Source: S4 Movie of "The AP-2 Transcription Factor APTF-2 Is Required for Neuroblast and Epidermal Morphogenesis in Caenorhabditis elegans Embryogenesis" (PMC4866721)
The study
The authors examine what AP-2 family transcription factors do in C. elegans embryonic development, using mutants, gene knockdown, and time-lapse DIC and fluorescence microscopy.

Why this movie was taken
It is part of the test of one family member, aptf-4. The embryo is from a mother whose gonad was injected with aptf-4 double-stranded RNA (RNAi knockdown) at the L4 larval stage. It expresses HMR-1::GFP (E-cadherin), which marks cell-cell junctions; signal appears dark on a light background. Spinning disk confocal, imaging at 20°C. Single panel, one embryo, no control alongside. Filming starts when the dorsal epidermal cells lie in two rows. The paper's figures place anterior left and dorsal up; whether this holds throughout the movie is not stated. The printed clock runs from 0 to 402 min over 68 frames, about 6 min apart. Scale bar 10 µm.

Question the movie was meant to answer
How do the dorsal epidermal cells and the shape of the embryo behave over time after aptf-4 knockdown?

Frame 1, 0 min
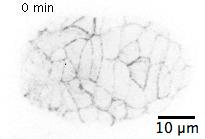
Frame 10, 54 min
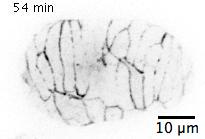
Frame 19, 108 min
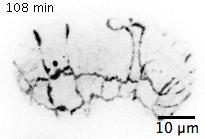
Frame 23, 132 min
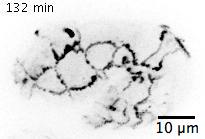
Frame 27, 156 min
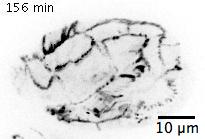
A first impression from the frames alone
The two dorsal neighbours that fail to pass each other are also the ones that never fuse. Seen: the wedge-shaped cell reaches the near seam border by 54 min, but its dorsal end stops at a strong HMR-1 junction against an outlined opposite cell. Both stay outlined until about 186 min, while boundaries anterior to them vanish between 24 and 108 min. Established: dorsal cells normally interdigitate, and most then join the hyp7 syncytium. Inference: in this embryo, failed intercalation and failed fusion fall on the same cells. Spanning the dorsum, or touching the far seam row, might license fusion. Alternatively these cells may have a changed fate that blocks both steps.

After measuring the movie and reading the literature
Two skin cells stay unfused, not through misplacement
In one worm embryo with reduced aptf-4, two misplaced dorsal skin cells keep their own outlines while the skin around them merges, but neighbours that also failed to cross the back lose their outlines, so failing to cross is not enough to explain staying separate.

What cannot be tested comes first: with one aptf-4 embryo and one junction marker, neither cause nor fusion itself is shown; border loss stands in for fusion.

Two dorsal cells do stay outlined while the epidermis around them loses its borders. The wedge is a closed outline at 0 min and gains a broad base on the near seam by 54-66 min. At 102 min its side edges stand 76 and 106 grey levels above background, against 8 for a blank. The opposite cell is a closed loop to about 102 min, then leaves the view; a loop sharing the wedge's far edge is seen from 138 min.

The proposed link does not hold. At 48 min at least five cells end at the zigzag midline junction, and Fig 9B colours a block of them as unfinished. Only two of these five or more stay outlined. At least three lose their borders by about 96-102 min: one near-row border falls from 13 to 3, another from 22 to 7, and an opposite-row border, always faint, from 7 to 1, with blanks of 1-4. For most of 42-66 min the wedge's strong cap faces one of the cells that loses its border, not the outlined cell. Thus cells that do not span can lose their borders on time, which is the refutation the first reader named, though here in the same embryo. Support from aptf-2(qm27) is weak. Its V-shaped non-spanning cell has no closed outline by 126-132 min, but its traced edges are still above blank at 96 min (25 and 28 against 3-8), so timing and spanning are unresolved.

What sets the pair apart comes earlier. Both sit medially at 0 min, away from or barely reaching their own seam row, and the wedge's edges are then stronger (35-41, cap 58) than other nearby dorsal borders. This favours an early cause particular to these cells, of position, birth or fate (inference). Against it, the opposite cell's edges are ordinary, and a strong border farther back (30) was later lost. APTF-4 expression in the lineage trees is broad and does not single out two cells. A local delay remains possible, since controls elsewhere keep about four dorsal borders at twofold. After 186 min the view jumps, so 'never' is not shown.

The paper reports the intercalation defect and shows these cells unfinished at 48 min; no discussion of their fusion was found. Delayed dorsal fusion and stalled intercalation are each known. This is a new instance of known defects, of low interest until lineage, fate and mixing markers are added.

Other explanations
R1, spanning or far-seam contact licenses fusion: about 0.1. For: 2 of 2 persistent cells are non-spanning. Against: at least 3 of 5 or more non-spanning cells in this embryo lose borders by about 102 min. The aptf-2(qm27) V cell is weaker evidence than it looks: its traced edges fall from 51 to 25 (left) but hardly change on the right (30 to 28) at 48-96 min, against blanks of 3-8, so they are NOT gone by 96 min, though tip spots and seam stubs enter the trace. No closed outline remains at 126-132 min. Whether the V cell reaches across before then is not resolved.
R2, delay local to these cells: about 0.27. For: controls elsewhere keep 4±1 dorsal borders at twofold, and WASP/Arp2/3 RNAi delays more. Against: neighbours lose borders more than 80 min earlier, which rules out only an embryo-wide delay.
R3, a normally separate cell (hyp11) or displaced seam cell: about 0.1. Against: the wedge is mid-posterior with several dorsal cells behind it, and no such pair is seen in wild type up to about 78 min. No fate marker, so untested.
R4, projection, focus or overlap artefact: about 0.03; closed outlines over many frames argue against it.

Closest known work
Nearest: PMC5612239 (passages opened). Dorsal hyp7 fusion scored by DLG-1 border loss; controls keep 4±1 borders at twofold, and WASP/Arp2/3 RNAi delays 8-9 fusions. Same: dorsal cells left unfused by a junction marker. Differs: many cells, actin genes, no cell-by-cell link to intercalation in the passages read. What is left as new: two medially misplaced cells in one aptf-4 embryo staying outlined while at least three other non-spanning cells do not.
PMC5127194 (passages opened): CDC-42/VAB-1 loss gives medial delay and comigration; blunt edges often resolve. Fusion of those cells not reported in the passages found.
PMC13072950 (parts opened): dorsal cells intercalate, 'after which they begin to fuse'; no rule that spanning permits fusion.
PMC8814893 and PMC2274882, passages opened: intercalation only. PMC12772960: no match for the terms used.
Eight searches found no such pair. Williams-Masson 1998 and Podbilewicz and White 1994 were not read.

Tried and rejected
Spanning as a licence for fusion: rejected as a rule from this embryo. My earlier reading that the aptf-2 V cell loses its edges by 78-90 min: withdrawn after measurement. Focus loss: rejected, since kept and vanished edges share an area. Rising junction strength: dropped, since seam rises too. Strong junctions at 0 min as a unique predictor: weakened, since a border of 30 was later lost and the opposite cell's edges are ordinary. Late quadrilateral as proof of permanent non-fusion: not used, because the view jumps. Wild-type midline zigzag at 42-66 min as a normal match: not used, depth unknown. Automatic peak counts along the whole AP line were noisy; only the isolated wedge peaks at 84-90 min were used.

